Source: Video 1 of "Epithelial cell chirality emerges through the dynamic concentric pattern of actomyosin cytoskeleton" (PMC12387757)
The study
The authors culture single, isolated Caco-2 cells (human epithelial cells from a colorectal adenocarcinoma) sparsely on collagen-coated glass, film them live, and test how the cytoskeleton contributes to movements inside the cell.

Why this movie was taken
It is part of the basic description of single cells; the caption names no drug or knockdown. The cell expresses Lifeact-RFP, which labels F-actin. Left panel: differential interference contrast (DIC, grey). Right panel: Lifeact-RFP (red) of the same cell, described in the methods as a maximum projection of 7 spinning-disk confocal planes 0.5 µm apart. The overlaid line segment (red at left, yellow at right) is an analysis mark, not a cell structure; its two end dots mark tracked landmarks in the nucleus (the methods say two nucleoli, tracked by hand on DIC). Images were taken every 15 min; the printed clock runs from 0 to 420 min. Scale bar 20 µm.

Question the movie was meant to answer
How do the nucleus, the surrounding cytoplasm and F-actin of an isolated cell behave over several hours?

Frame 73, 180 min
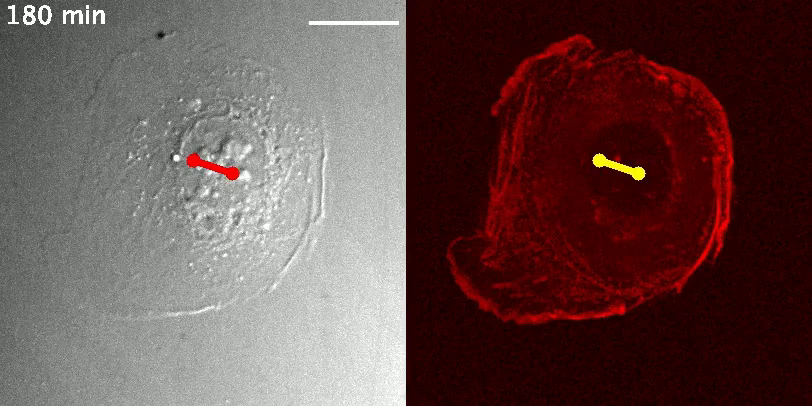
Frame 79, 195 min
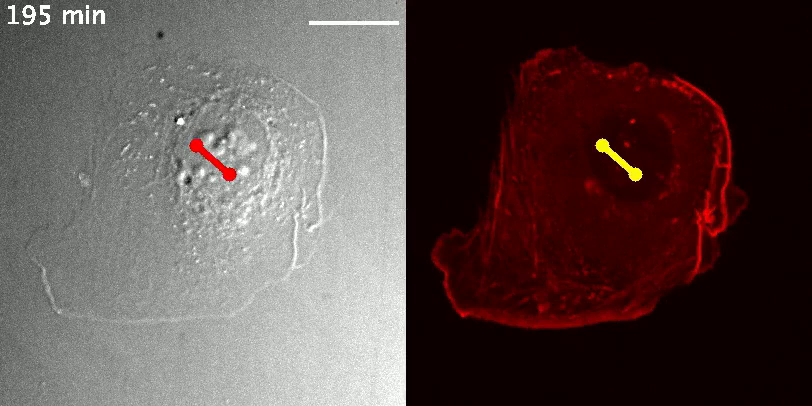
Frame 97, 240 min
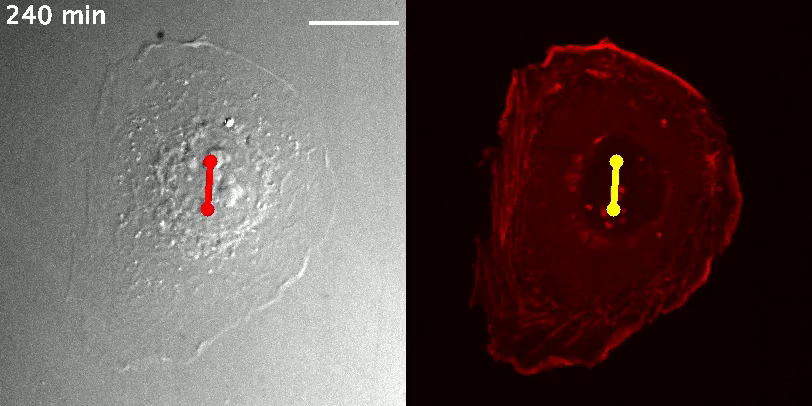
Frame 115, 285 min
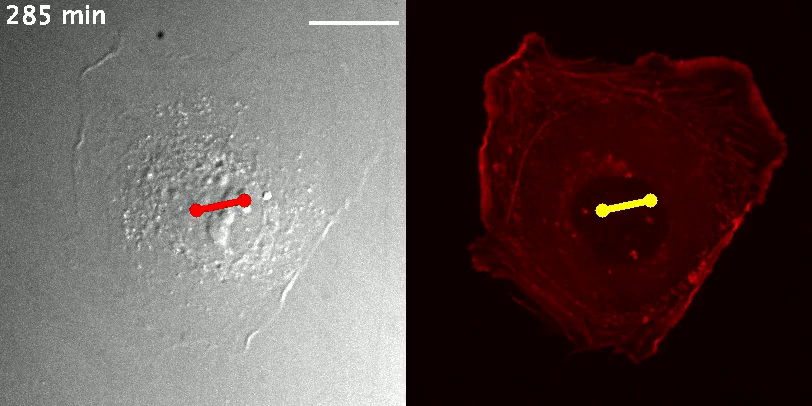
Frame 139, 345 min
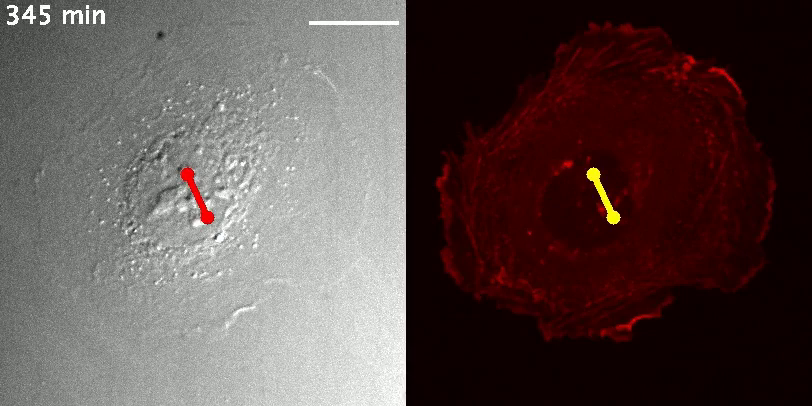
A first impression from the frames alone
Edge lobes appear to travel counterclockwise while the nucleus and cytoplasm turn clockwise. Seen by eye: the lobe tip starts at lower left (180-195 min), passes through the lower margin (225-255 min) and ends near the lower right (270 min). That is roughly 70° counterclockwise in 90 min. The upper-left corner then shifts from the top toward the left flank (270-345 min), the right corner rises (285-330 min), and the upper F-actin bundles tilt the same way. The right tip also creeps upward at 75-105 min. The earlier summary found no consistent rotation of the whole edge pattern. These are shorter episodes of lobe migration, which a whole-movie average could hide. Inference: with little external torque, a clockwise interior could be balanced by a counterclockwise bias in edge traction, flow or lobe renewal. Chance and picking out salient corners remain serious alternatives.

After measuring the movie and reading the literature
Cell-edge lobes travel opposite to the spinning nucleus
In one isolated gut-derived cell whose nucleus turns steadily clockwise, the bulges of the outer edge travel counterclockwise for about three hours; 3 of 8 other cells show a similar bias, too few to say that it is a rule, and nothing shows that the two motions are mechanically linked.

Three tests that a broader claim needs could not be run: many untreated cells, fine-time tracking of rim F-actin in this cell, and traction force. The claim is therefore about one cell, with partial recurrence.

The nucleus turns clockwise throughout, 590 degrees in seven hours. From about 150 to 345 min the lobes of the edge shift counterclockwise. The lower-left lobe moves from 215 to 275 degrees between 180 and 285 min, and the upper-left corner from 100 to 165 degrees between 255 and 330 min. The whole-outline kymograph shows bands of protrusion followed by retraction, and a handedness measure exceeds 1000 direction-neutral surrogates, whatever the threshold or centre. This is one episode: before and after it there is no significant drift. The reader's early right-tip drift is not established, and the lobe is at the bottom, not the lower right, at 270 min.

Three of eight other cells repeat the bias: Video 3, nocodazole and blebbistatin, the last only after slow trends are removed. Their nuclei turn clockwise. SMIFH2, CK666 and CN03 show none, Video 4 leans the other way, and latrunculin A is confounded. With cells as the unit, the hand is not established (p 0.148 raw, 0.062 high-passed).

What moves? Left-flank bundles appear to stay while the lobe retracts there and extends on the other side (by eye). In other control cells the paper shows nearly stationary outer filaments, bundles anchored at both ends, and peripheral flow near zero. I infer edge renewal rather than a turning rim. My own tracking was uninformative.

Torque balance is not supported. CK666 and SMIFH2 nuclei turn without significant edge drift, and the blebbistatin edge bias is clearest after its nucleus has nearly stopped. The negatives are limited: planted drift at half the edge's own fluctuation was often missed. Whether Arp2/3 lamellipodia drive the wave is a guess from one cell.

The passages and figures I opened do not report edge travel; several figures remain unopened. The nearest paper opened, on fibroblast chirality, measures internal fibres. What is left as new is the direction of lobe travel, opposite to the nucleus, in 4 of 9 cells. Edge kymographs of the authors' control cells would decide whether it is handed or chance.

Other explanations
1. Torque balance (reader). For: opposite sense in 4 cells. Against: CK666 and SMIFH2 nuclei turn clockwise 370 and 415 deg without significant edge drift. The blebbistatin nucleus moves only about 11 deg more after about 210 min, yet its edge bias is clearest then (+0.35 high-passed, 0 of 300 surrogates as large). The CW interior flow could persist unseen there, and substrate traction was not measured. About 0.1.
2. Material CCW rotation of the rim. Against: the paper's LLSM kymograph on an outer circle near the substrate shows nearly stationary filaments, summarised as immobile stress fibres (different cell, about 25 min). Control bundles are described as anchored at both ends. PIV azimuthal velocity falls to about zero at the periphery. My tracking could not test it in this movie. About 0.1.
3. Achiral edge waves that happened to go CCW. For: one episode in the main cell, one cell per condition, non-significant cell-level tests. Against: all four cells that passed, including three not chosen for it, share a sign. About 0.45; it is nearly as likely as a handed wave.
4. Artefact from repeated frames, drift or threshold. Excluded by unique-frame sampling, fixed and smoothed centres, other thresholds and planted controls. About 0.02.
5. Picking salient corners. Excluded for this cell by whole-outline statistics. About 0.03.

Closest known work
Nearest opened, besides the source: PMC9922260 (Tee 2023; passages read). Fibroblasts on circular islands: radial fibres tilt right and transverse fibres swirl anticlockwise. Same: single-cell actin chirality measured by annulus. Different: internal fibres, with the cell edge replaced by a best-fit circle in the measurement, so edge travel is not what it measures.
PMC12387757 (source; opened in passages): same cells, clockwise interior, immobile stress fibres; edge travel not described.
PMC7380942 (opened by word search): periodic RhoGTPase waves at leading and trailing edges; no text matched lateral, clockwise, around the cell or periphery.
Listing only: PMC6799977 (waves coupled to cell shape), PMC10942803 (C2C12 left-right organelle bias).
From memory or citations, not found: Yamanaka and Kondo 2015, rotating lamellipodium wave models, Ozawa 2020.
Left as new: direction of lobe travel at a free edge, CCW while the nucleus turns CW, in 4 of 9 cells. Edge waves as such are not new.

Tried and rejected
- Patch tracking by depth from the edge: 10 px limit is below the roughly 20 px expected; its zero at the rim is not counted.
- Wider polar tracking: recovered a planted 9 deg, but real patches scattered, median +2 to +3 deg per 15 min (CCW) with similar fractions on both sides at low threshold; uninformative, and leaning if anything against a wholly fixed rim.
- Advection fit: main 0.31, Video 3 0.18, nocodazole 0.33 deg/min with intervals above zero; blebbistatin, SMIFH2, CK666, CN03 include zero; Video 4 -0.04, interval just below zero (CW).
- Frame-shuffle null replaced by phase-randomised surrogates. Shuffling had made Video 4 CW significant at 30-60 min lags and CK666 CCW at 60 min; Video 3 changed sign at 60 min lag.
- First SMIFH2 and CK666 nuclear angles corrupted by the scale bar, redone.
- Latrunculin A (p<0.005): one piece fills a notch in a collapsed cell; not counted. CN03: neighbour material at the frame edge; weak negative.
- Nocodazole mask touches the border at about 30-60 min; after 90 min the bias holds only high-passed.
- Pooled surrogates over the other movies give p 0.022 or less, but cells, not frames, are the unit, so the cell-level test is reported.
- Frame views of nocodazole and blebbistatin refused; only contour sheets seen.

